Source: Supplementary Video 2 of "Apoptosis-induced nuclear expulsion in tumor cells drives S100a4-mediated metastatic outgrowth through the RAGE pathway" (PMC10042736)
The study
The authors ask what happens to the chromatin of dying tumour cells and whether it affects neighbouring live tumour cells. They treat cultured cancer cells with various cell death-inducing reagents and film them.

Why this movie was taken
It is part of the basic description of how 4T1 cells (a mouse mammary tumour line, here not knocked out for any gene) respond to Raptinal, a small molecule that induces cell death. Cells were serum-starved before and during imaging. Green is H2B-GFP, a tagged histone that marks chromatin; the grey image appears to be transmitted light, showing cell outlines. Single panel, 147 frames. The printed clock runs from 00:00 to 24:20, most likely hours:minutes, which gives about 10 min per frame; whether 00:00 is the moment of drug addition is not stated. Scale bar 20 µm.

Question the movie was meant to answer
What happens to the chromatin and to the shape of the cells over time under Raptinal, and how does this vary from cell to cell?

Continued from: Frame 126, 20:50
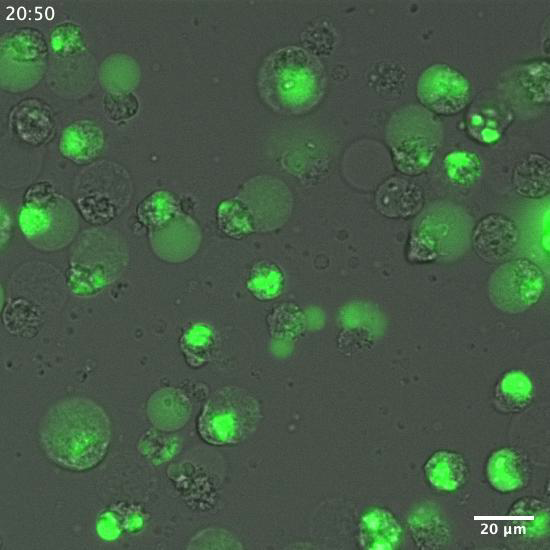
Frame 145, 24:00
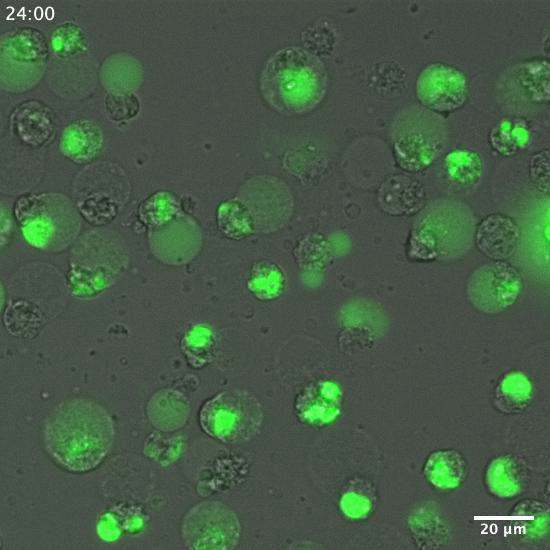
New lysis has nearly stopped, and sealed cells only drift or roll, keeping the size and H2B-GFP level of their bubbles. The cell with two small filled bubbles moves about 25 µm and turns, with both still attached. Unenclosed chromatin keeps dispersing: the haze beside its remnant loses over half of its remaining signal, and the frayed crescent about a fifth, while sealed balloons stay almost constant.

Chromatin escape is evidently not inevitable after bubbling. The labelled cell whose bubble appeared at 17:10 still keeps several bright lobes beside a nearly H2B-GFP-free bubble almost seven hours later. A cell that drifts in by 24:00 has bright, compact chromatin beneath a faint bubble about 25 µm across with almost no H2B-GFP, though when that bubble formed was not seen. Such chromatin probably stays cross-linked or walled off, so water entry alone does not release it.

The late fragmented cell, pale-edged at 20:50, now has fewer distinct pieces amid granular signal. Its chromatin may be loosening, but rolling could overlap the pieces. A few compact-chromatin cells still keep fairly sharp margins, so even at 24 hours fates differ between cells.

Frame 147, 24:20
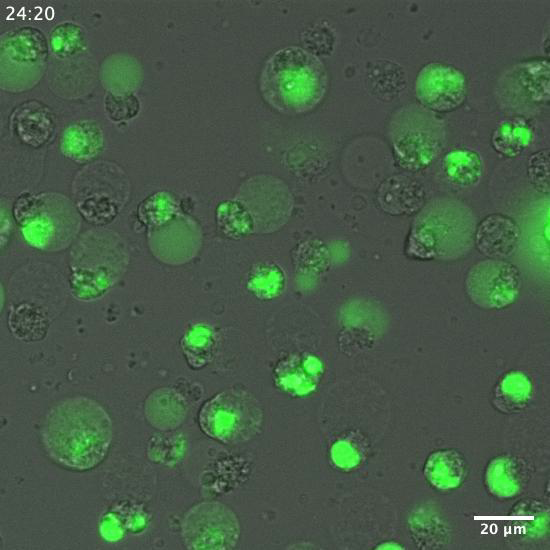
The population has reached a near-static end state: over these last 20 minutes no cell visibly starts lysis, and neither bubble size nor H2B-GFP distribution clearly changes. The useful evidence comes from drift. The compact-chromatin cell moves about 17 µm and the multilobed cell about 12 µm, and each carries its pale, nearly H2B-GFP-free bubble along. These bubbles therefore belong to those cells and remain attached, and their chromatin is still retained in the cell body, probably because it stays tightly condensed or walled off. The cell with two small filled bubbles keeps both; one looks softer, most simply from tilting out of focus.

Across the movie, early blebbing and chromatin fragmentation gave way, at different times in different cells, to ballooning and lysis. Chromatin then either spread into bubbles or stayed compact. In most cells it remained with its remnant, but two chromatin bodies without an enclosing edge lost roughly 80% and 45% of their H2B-GFP over many hours, so some chromatin or histone probably dispersed into the medium. Its arrival at neighbouring cells is not shown.

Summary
Raptinal-treated 4T1 cells first contract and bleb, then mostly swell and lyse, while H2B-GFP reports where their chromatin goes. In other work, Raptinal activates caspases through mitochondrial cytochrome c release (PMC11335860). Caspase-cleaved ROCK1, which drives apoptotic contraction elsewhere (PMC8087448), would explain the blebbing, although this movie measures neither.

The cells are already rounded at 00:00. Between about 00:30 and 01:10 many bleb, and their chromatin is displaced, condensed or split into lobes. From about 01:20 contraction eases and many blebbed cells merge back into smooth spheres, some with separate chromatin pieces inside. Cells then lose their sharp margins one after another and form bubbles, probably as water enters through a failing plasma membrane. Bubbles are common by 09:50, and late cells still fail at 13:00–20:50. In many, chromatin loosens and spreads into the attached bubble over minutes to hours; in others it stays compact. After about 21:00 little new happens, except that chromatin without an enclosing edge keeps fading.

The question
The movie answers it partly. It clearly shows changing shape and chromatin: compact, off-centre masses (00:00), blebbed cells with displaced or fragmented chromatin (01:10), re-rounded cells beside early balloons (05:50), then H2B-GFP-filled bubbles attached to granular remnants (12:40, 24:20).

Variation is equally clear. Onset ranges from before 00:40 to many hours later. At 24:20 some chromatin is diffuse, while other chromatin stays compact beside nearly empty bubbles.

Drift, including a field-wide jolt at 05:50, breaks many single-cell histories, so route frequencies cannot be counted. Without an untreated control, caspase reporter or permeability dye, Raptinal's role and the mode of death remain inferred; in cells with abundant gasdermin E, Raptinal can also cause lytic pyroptosis (PMC11335860). Transfer of chromatin to live neighbours is not shown.

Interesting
1. Bubbles often form before chromatin enters (06:10–06:50), and some remain almost H2B-GFP-free, one for about seven hours (17:10–24:20). Chromatin loosening therefore seems to need a second step after membrane failure. In the paper's companion Padi4-knockout movie, titled as Raptinal treatment, many bubbles also form but stay almost empty beside compact chromatin, which points to histone citrullination by Padi4; later work links Padi4 to chromatin expulsion by apoptotic tumour cells (PMC12317086). I am confident of the order, fairly confident of Padi4's part. Test with a permeability dye, a lamin marker and citrullinated-histone staining.

2. Blebbed cells merge back into spheres while nuclear pieces stay separate (by 03:50). Falling ATP could relax actomyosin before lysis. The re-rounding is well supported; the cause is a guess. Test with ATP and myosin reporters, and by asking whether ROCK inhibition removes the blebbed stage.

3. Enclosure, not loosening alone, may decide what is released. Sealed balloons hold nearly constant signal, and one bubble grows from about 12 to 16 µm after 12:40, its total signal steady from about 13:50. The large dim sphere instead shrinks from about 20 to 16 µm by 12:40 and 13 µm at the end, slowly losing signal. One dome that lost its edge around 08:40 fades by about 80%. Confidence is moderate, because focus and tilt affect both size and brightness. Test with z-stacks, osmolyte changes, added DNase, and a DNA dye to tell chromatin from free histone.

